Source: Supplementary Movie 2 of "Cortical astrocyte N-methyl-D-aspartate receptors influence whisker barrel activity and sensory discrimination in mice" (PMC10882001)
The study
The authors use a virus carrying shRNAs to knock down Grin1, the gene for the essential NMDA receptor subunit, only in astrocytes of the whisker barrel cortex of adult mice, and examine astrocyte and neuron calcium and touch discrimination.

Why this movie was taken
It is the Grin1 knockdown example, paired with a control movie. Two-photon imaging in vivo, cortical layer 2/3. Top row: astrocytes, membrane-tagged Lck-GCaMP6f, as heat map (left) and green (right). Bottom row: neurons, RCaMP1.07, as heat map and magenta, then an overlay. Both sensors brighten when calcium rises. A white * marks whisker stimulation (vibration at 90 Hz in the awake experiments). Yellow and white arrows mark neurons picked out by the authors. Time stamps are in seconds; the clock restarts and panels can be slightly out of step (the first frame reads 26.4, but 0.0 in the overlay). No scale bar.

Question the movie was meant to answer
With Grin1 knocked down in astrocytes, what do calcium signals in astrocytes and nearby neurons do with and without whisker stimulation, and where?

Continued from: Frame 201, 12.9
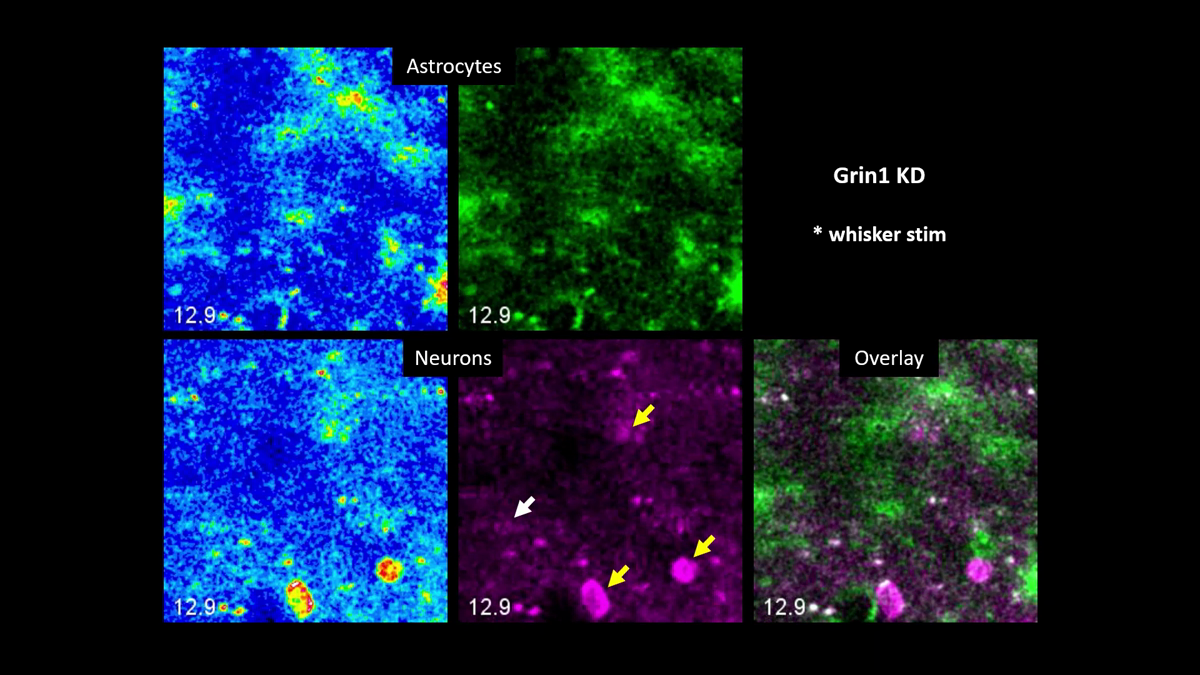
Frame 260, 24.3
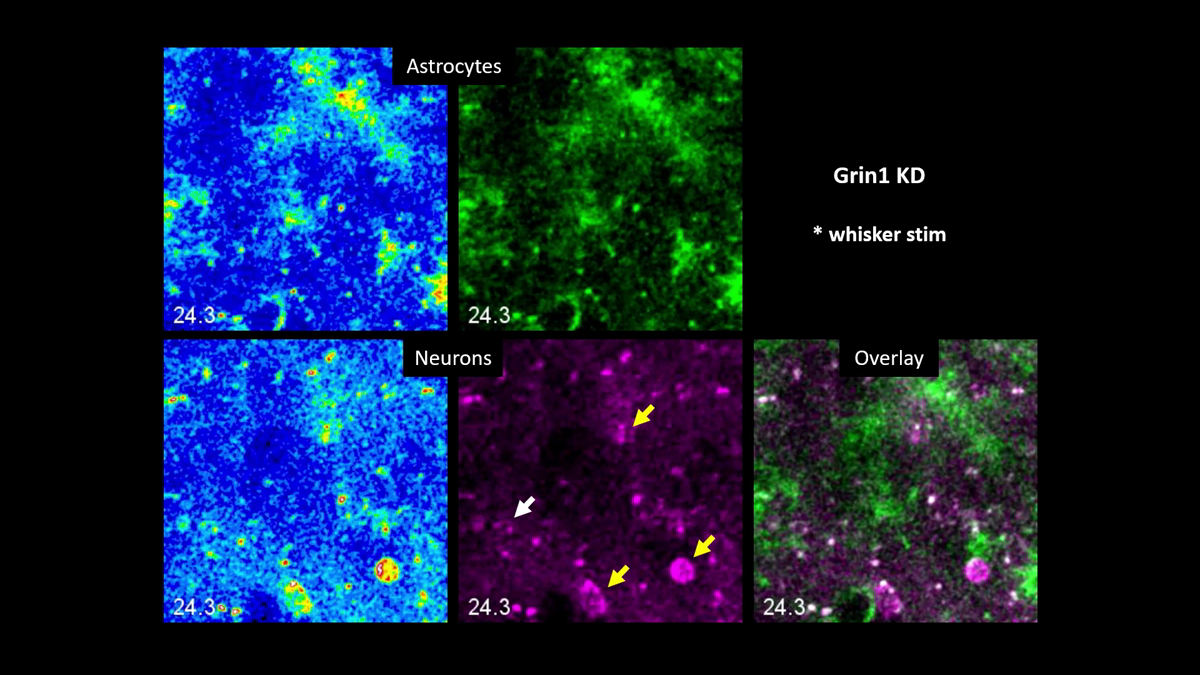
The astrocytes return to a steady pattern after stimulation, while the neurons keep firing on separate schedules. The Lck-GCaMP6f patch on the upper astrocyte's far arm is still strong at 14.1, when the tissue jerk seen at 12.9 has passed, and fades by 15.9, leaving a continuous diagonal process. A similar jerk near 22.4 raises the same place far less, so the patch was probably a local calcium rise lasting about four seconds. Whether touch triggered it cannot be settled from one event. A side branch of the same cell brightens modestly around 20 to 21; no larger astrocyte event follows.

The right yellow-arrowed soma keeps strong RCaMP signal, thinning slightly toward a ring at 24.3, consistent with sustained spiking. The upper soma fills by 13.5, dips briefly at 15 and more deeply near 18.9, is bright again at 20 to 21 and dims by 24.3. These are probably separate bursts, though the dips near 15 and 18.9 coincide with small changes in neighbouring processes. The lower soma flashes briefly near 15, 17.4, 18.9, 22.5 and 24.3, several times together with tissue movement, so focus probably drives much of its change. The white-arrowed neuron stays quiet.

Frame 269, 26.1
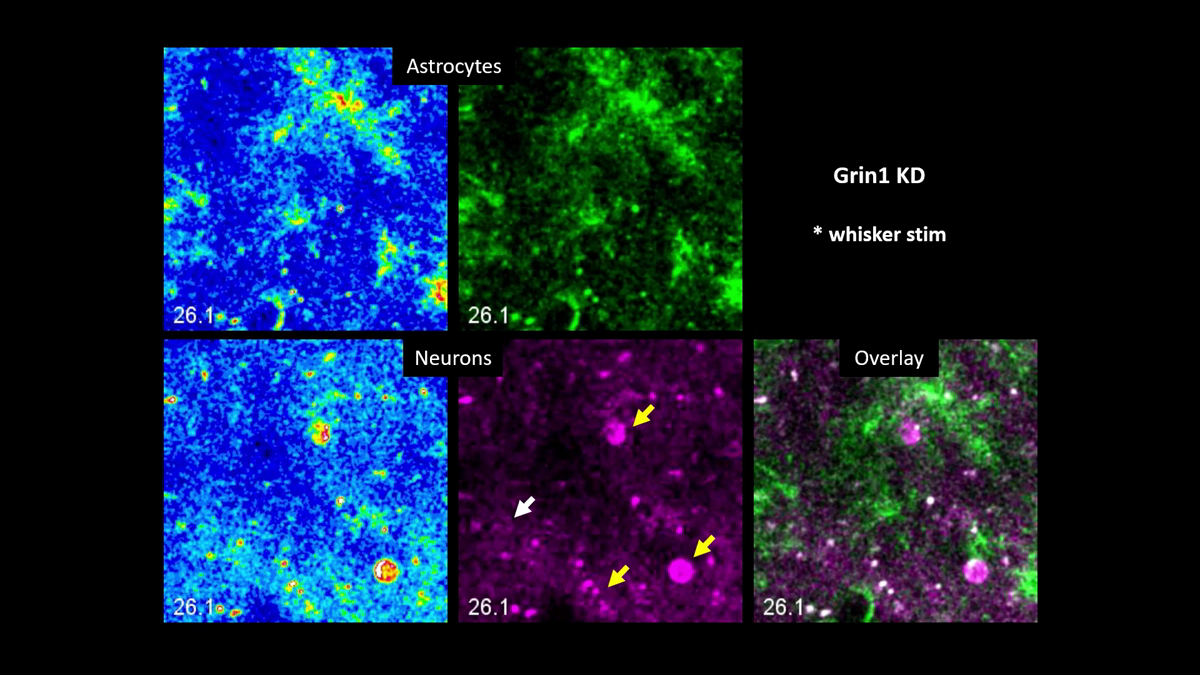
Two neurons build their activity over about two seconds with no stimulus marked, and the astrocytes produce no clear calcium event alongside them. The right yellow-arrowed soma refills with RCaMP from 24.9 and is uniformly bright by 26.1, so the easing I suggested at 24.3 was at most a brief lull in its spiking. The upper soma grows from a faint patch into a bright, round body, mostly by 25.5.

The perivascular rim becomes complete over the same period while the lower soma fades to specks, so a focal shift probably explains that fading and part of the upper cell's rise. Between 25.5 and 26.1 the rim hardly changes, yet the upper soma and neuropil brighten further, making real calcium entry more likely. The bout therefore probably began before the 0.6 s step I described earlier.

A small Lck-GCaMP6f patch beside the upper astrocyte sharpens along with the focus, so it is weak evidence for a response. The central astrocyte stays low.

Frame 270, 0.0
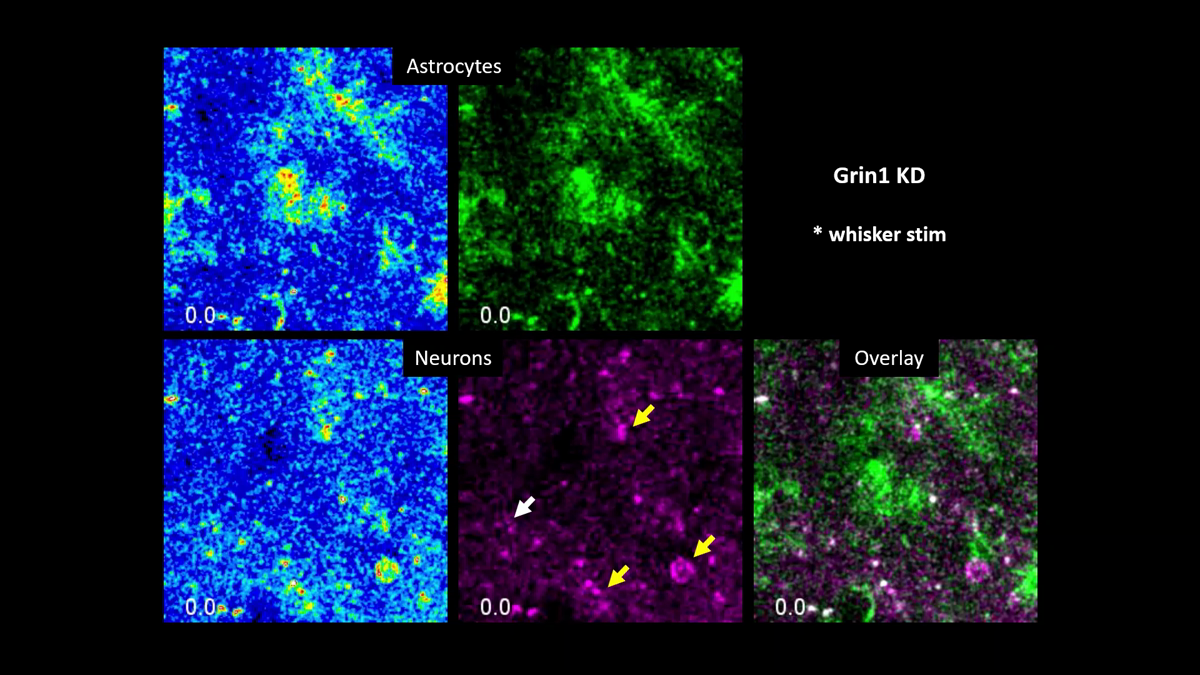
The neurons and astrocytes have not passed from one state to the other here: the clock has restarted, and the 0.0 pattern matches the earlier one, so this is almost certainly the same recording replayed. The central astrocyte event, the neuronal bouts and the single touch trial therefore each still count once.

Seen side by side, the two moments are contrasting calcium states. At 0.0 the central astrocyte has high Lck-GCaMP6f in both lobes, while the right yellow-arrowed neuron is only a RCaMP ring; at 26.1 that soma was filled and the astrocyte low. The neuron keeps its outline, so real calcium probably accounts for most of its difference. The upper soma is less certain, because the perivascular rim is thinner at 0.0 and focus may differ.

The ring at 0.0 is still well above the near-background level this neuron reached late in touch, so it is less active and not silent. Knockdown astrocytes can thus raise calcium spontaneously without these neurons being at their most active, possibly from internal stores or residual receptors; whether they do so less often cannot be told from this field alone.

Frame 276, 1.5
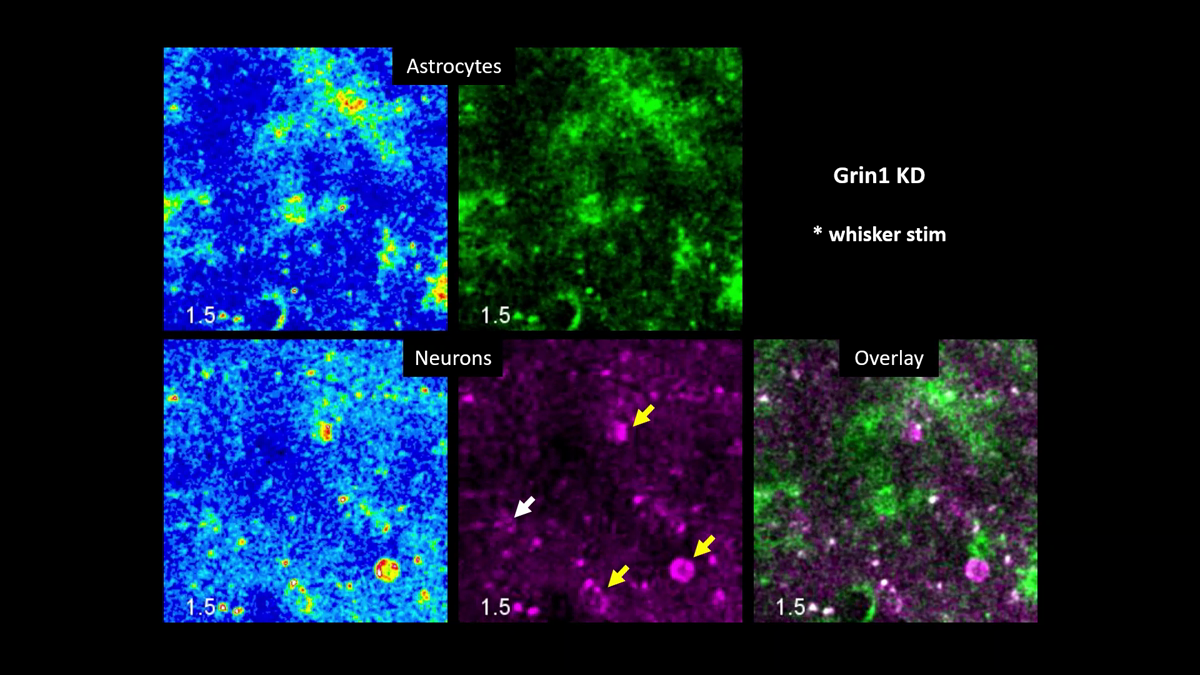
The central astrocyte is again clearing its calcium while the upper astrocyte and the neurons begin to rise, with no stimulus marked; this is the same recording replayed, so the event is not counted again. Lck-GCaMP6f in the central cell's upper lobe has mostly gone by 0.9, and the lower lobe shrinks to a compact patch by 1.5, supporting partly separate compartments, each emptied by its own pumps.

A small patch between this cell and the upper astrocyte becomes clearer by 1.5, as the upper hot spot grows. It is probably a branch of the upper cell joining its flare, although spread from the central cell or a focal shift is possible.

The right yellow-arrowed neuron goes from a dim RCaMP ring to a bright one by 0.9 and is nearly filled by 1.5, while the upper soma and neuropil brighten mainly after 0.9. Knockdown astrocytes can therefore still generate local, unsynchronised calcium signals, but whether these are reduced needs the control.

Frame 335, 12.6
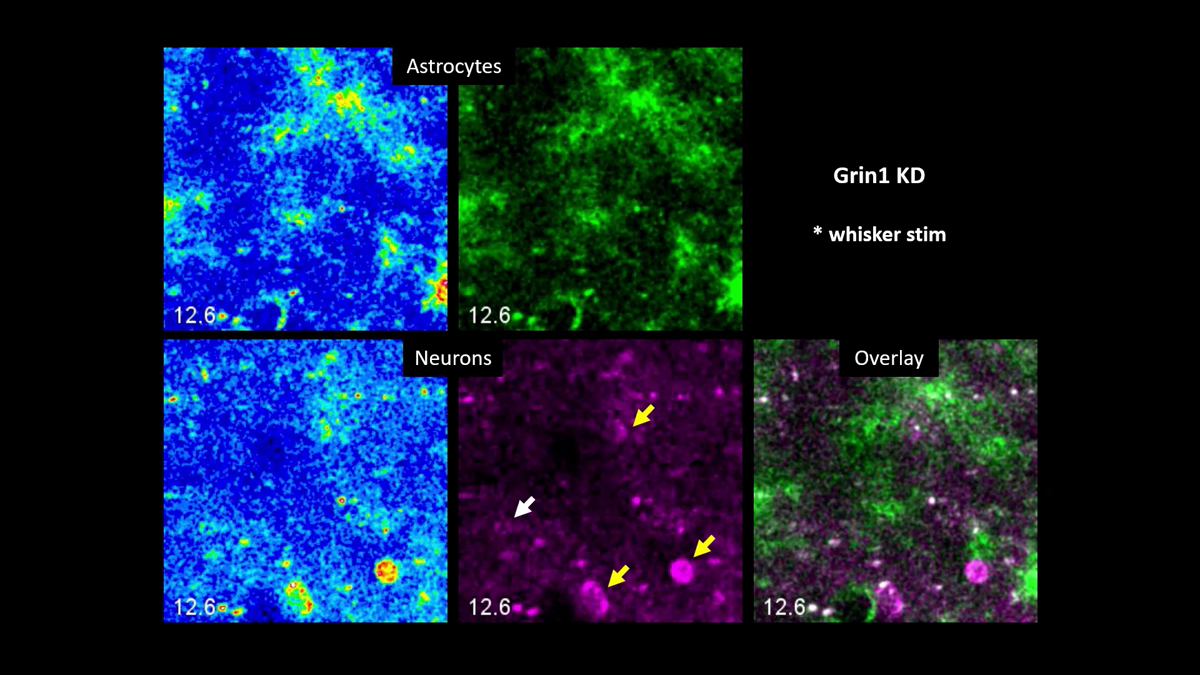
The upper astrocyte completes a flare that whisker touch did not start, while the right yellow-arrowed neuron loses its signal and then recovers during the touch. This is the same trial replayed, so nothing counts twice. Lck-GCaMP6f peaks in a soma-sized patch near 3.3, before the mark appears at 3.9, stays bright to about 5.1 and falls mostly by 6.0, leaving a modest hot spot. A sustained release from internal stores, followed by pumping, would fit.

As that flare ends, two small patches at the corner of the field take over in turn: the first is brightest near 4.8, the adjoining one near 6.6, and both are gone by 10. Calcium may be passing between neighbouring processes, or each may respond separately.

The right neuron has already weakened to a dim RCaMP ring by 3.3, so much of its decline precedes touch. It is a faint outline from 5.1 to 9, barely there near 10, returns as a ring at 10.8 with the mark still on, and is filled by 12.6. The white-arrowed cell's ring is present by 5.1 and recurs near 8.4, so local inhibition could help to keep the right neuron low but cannot have started its fall.

The small patch on the upper astrocyte's far arm is brighter from 11.4, before the rim changes at 12.6, so focus alone does not explain it. For the lower soma, focus may contribute.

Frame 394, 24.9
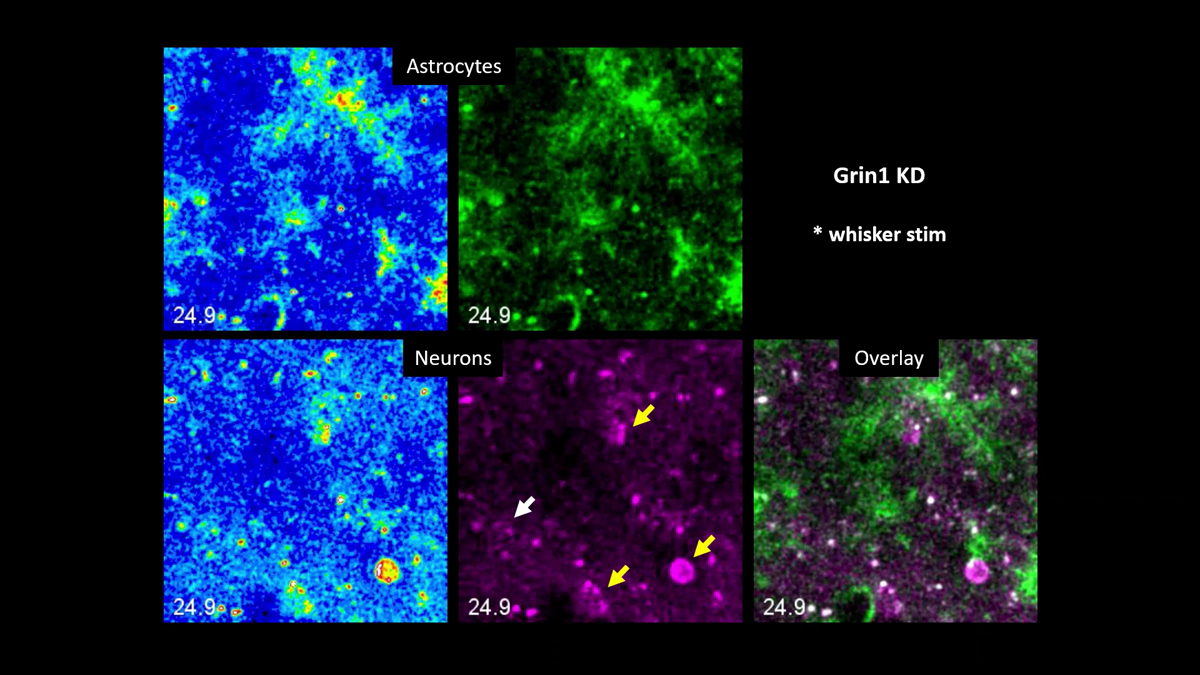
Ongoing neuronal firing continues after touch on separate schedules, while the upper astrocyte ends one local calcium event and shows a second, weaker one. This is the same trial replayed, with no stimulus marked. The right yellow-arrowed soma holds strong RCaMP signal throughout, consistent with sustained spiking. The upper soma is bright by 15.3, dips at 18.6, recovers at 20.4 and weakens again by 24.9, as separate bursts would do. The white-arrowed neuron stays quiet.

Lck-GCaMP6f on the upper astrocyte's far arm is at its highest near 13.5 and has faded by 15.9. In a side branch of the same cell it brightens by about a quarter in a compact spot from 19.2, is highest at 20 to 21, and is weak by 22.2, then partly returns at 23.1. The branch was about as bright near 2 to 3, so this is a small fluctuation more than a distinct event. The perivascular rim changes little from 18.6 to 20.4, making a focal shift less likely. The upper neuron is active nearby then, but also at 15.3 without such a spot, so coupling is unproven.

The lower soma flashes near 15, 17.4, 18.9 and 22.5, often with small tissue movements, so its firing cannot be read securely.

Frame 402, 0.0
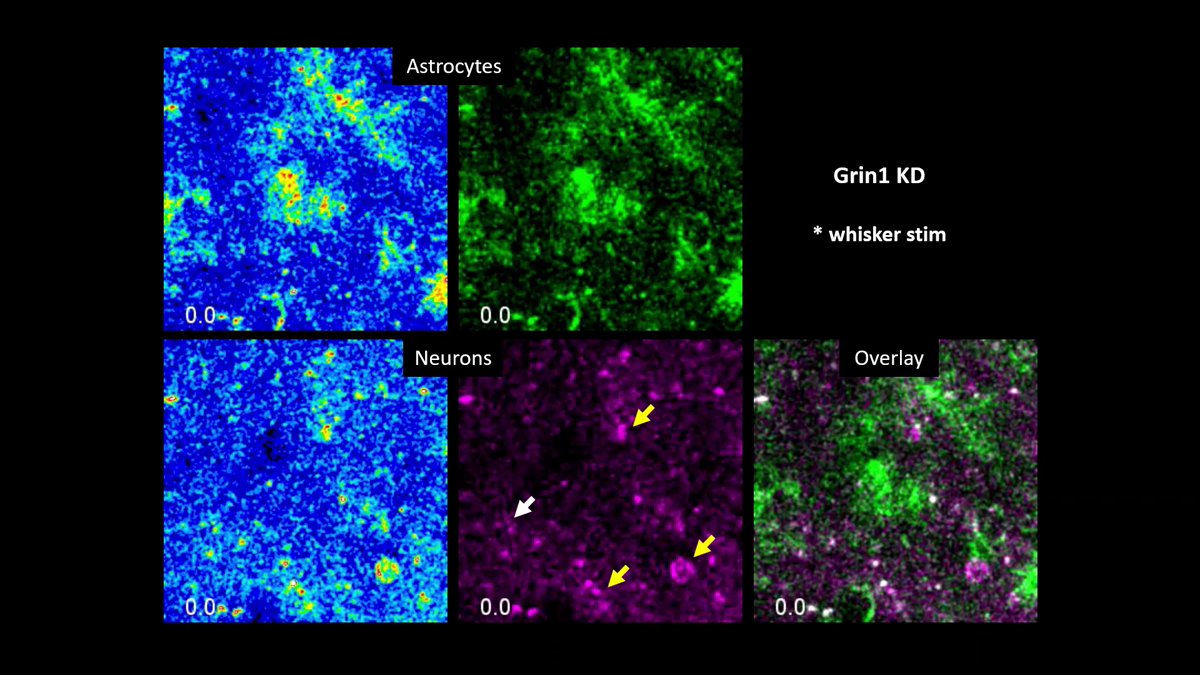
Two neurons are finishing the recording in an active state, and the clock then restarts, so the central astrocyte's bright two-lobed event at 0.0 is the replayed opening and not a response to them. Before the restart, the right yellow-arrowed soma stays filled with RCaMP, while the upper one grows from a partial patch at 24.9 to a round body at 26.1, probably through renewed spiking. The central astrocyte stays low throughout.

One astrocyte region deserves more attention: the branched Lck-GCaMP6f process touching the right soma. It is brightest at 24.9, weakens slightly while that neuron stays strongly active to 26.1, and is a little fainter again at 0.0, when the neuron is a RCaMP ring. Calcium entry coupled to this neuron, for example through glutamate, would be expected to hold or raise the process during the bout, so coupling finds no support here. The thinner perivascular rim and grainier signal at 0.0 make focus and noise likely contributors to the rest.

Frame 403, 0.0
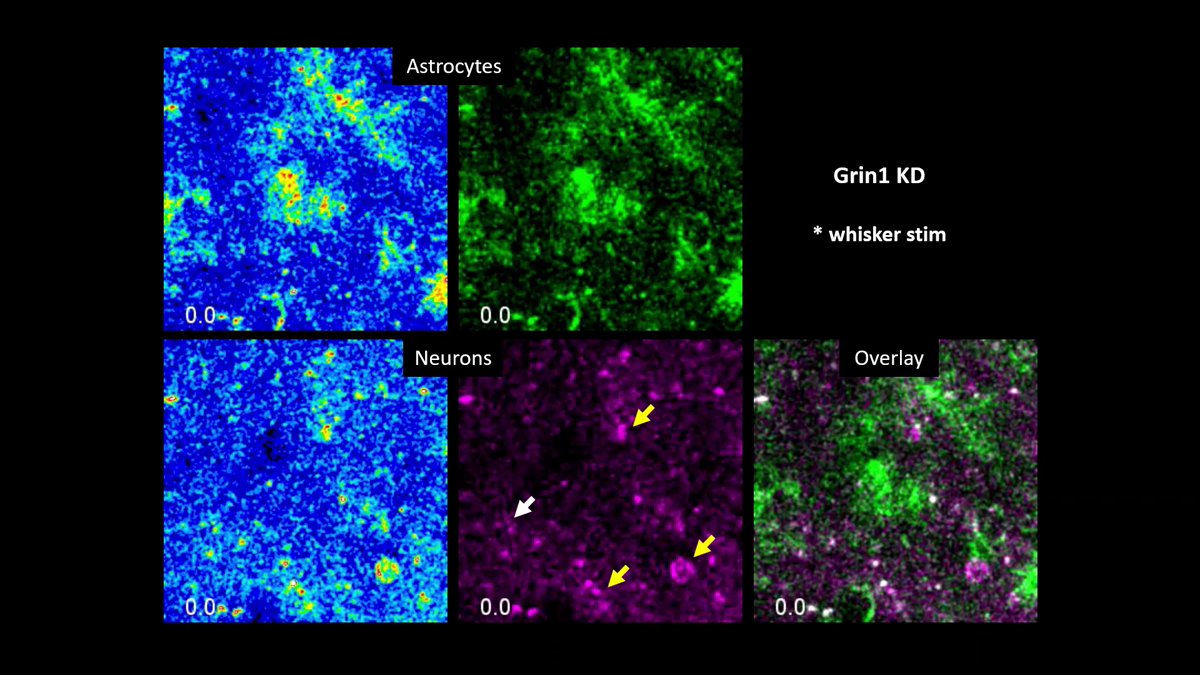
The astrocytes and neurons show no new activity here. Both sensors match the previous view down to the grain and the clock still reads 0.0, so this is the same moment held, not evidence that calcium stayed steady.

That moment still shows the central knockdown astrocyte with high Lck-GCaMP6f in both lobes while the right yellow-arrowed neuron is a dim RCaMP ring and no whisker stimulus is marked. Taken over the whole recording, these astrocytes raise calcium locally and on separate schedules, probably from internal stores or residual receptors: the central cell at the start, the upper one before touch, two patches at the field's corner around and during touch, and one on the upper cell's far arm as touch ends. Most of the astrocyte field shows no rise with touch or with neuronal bouts. The neurons keep firing at rest, and the white-arrowed one responds to touch. With one trial, how much of this reflects Grin1 loss remains open.

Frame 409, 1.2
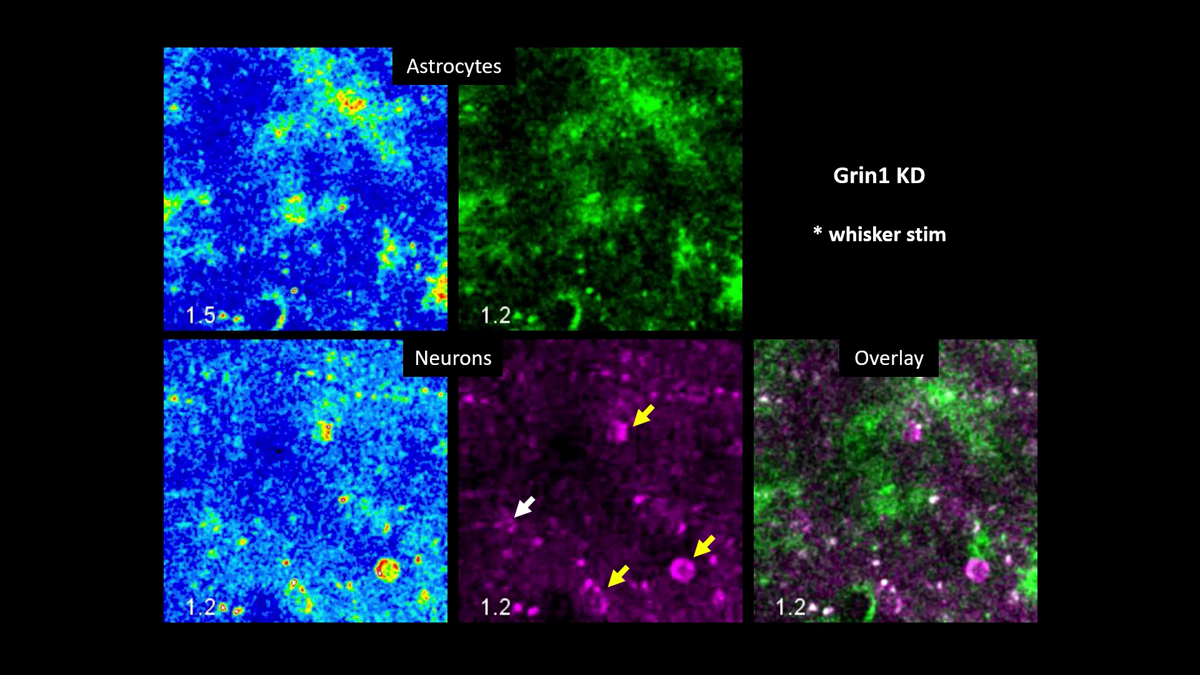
An astrocyte process touching the right yellow-arrowed neuron strengthens as that neuron becomes active, while the central astrocyte clears its calcium. This is the replayed opening with no stimulus marked, so no event is counted again. Lck-GCaMP6f beside the soma changes from a thin, branched pattern at 0.0 to a denser patch by 1.2, as the soma goes from a dim RCaMP ring to a bright, nearly filled body.

This keeps local coupling possible, for instance through glutamate acting on metabotropic or residual NMDA receptors. However, a faint loop beside the process disappears, the perivascular rim thickens and a row of RCaMP beads emerges, so a focal shift could produce much of the patch. The soma's rise is safer, because its outline barely moves.

The central upper lobe is still bright at 0.3 and near background by 1.2, opposite in direction to the process. Any coupling would therefore be confined to local processes, not shared by the astrocytes as a whole.

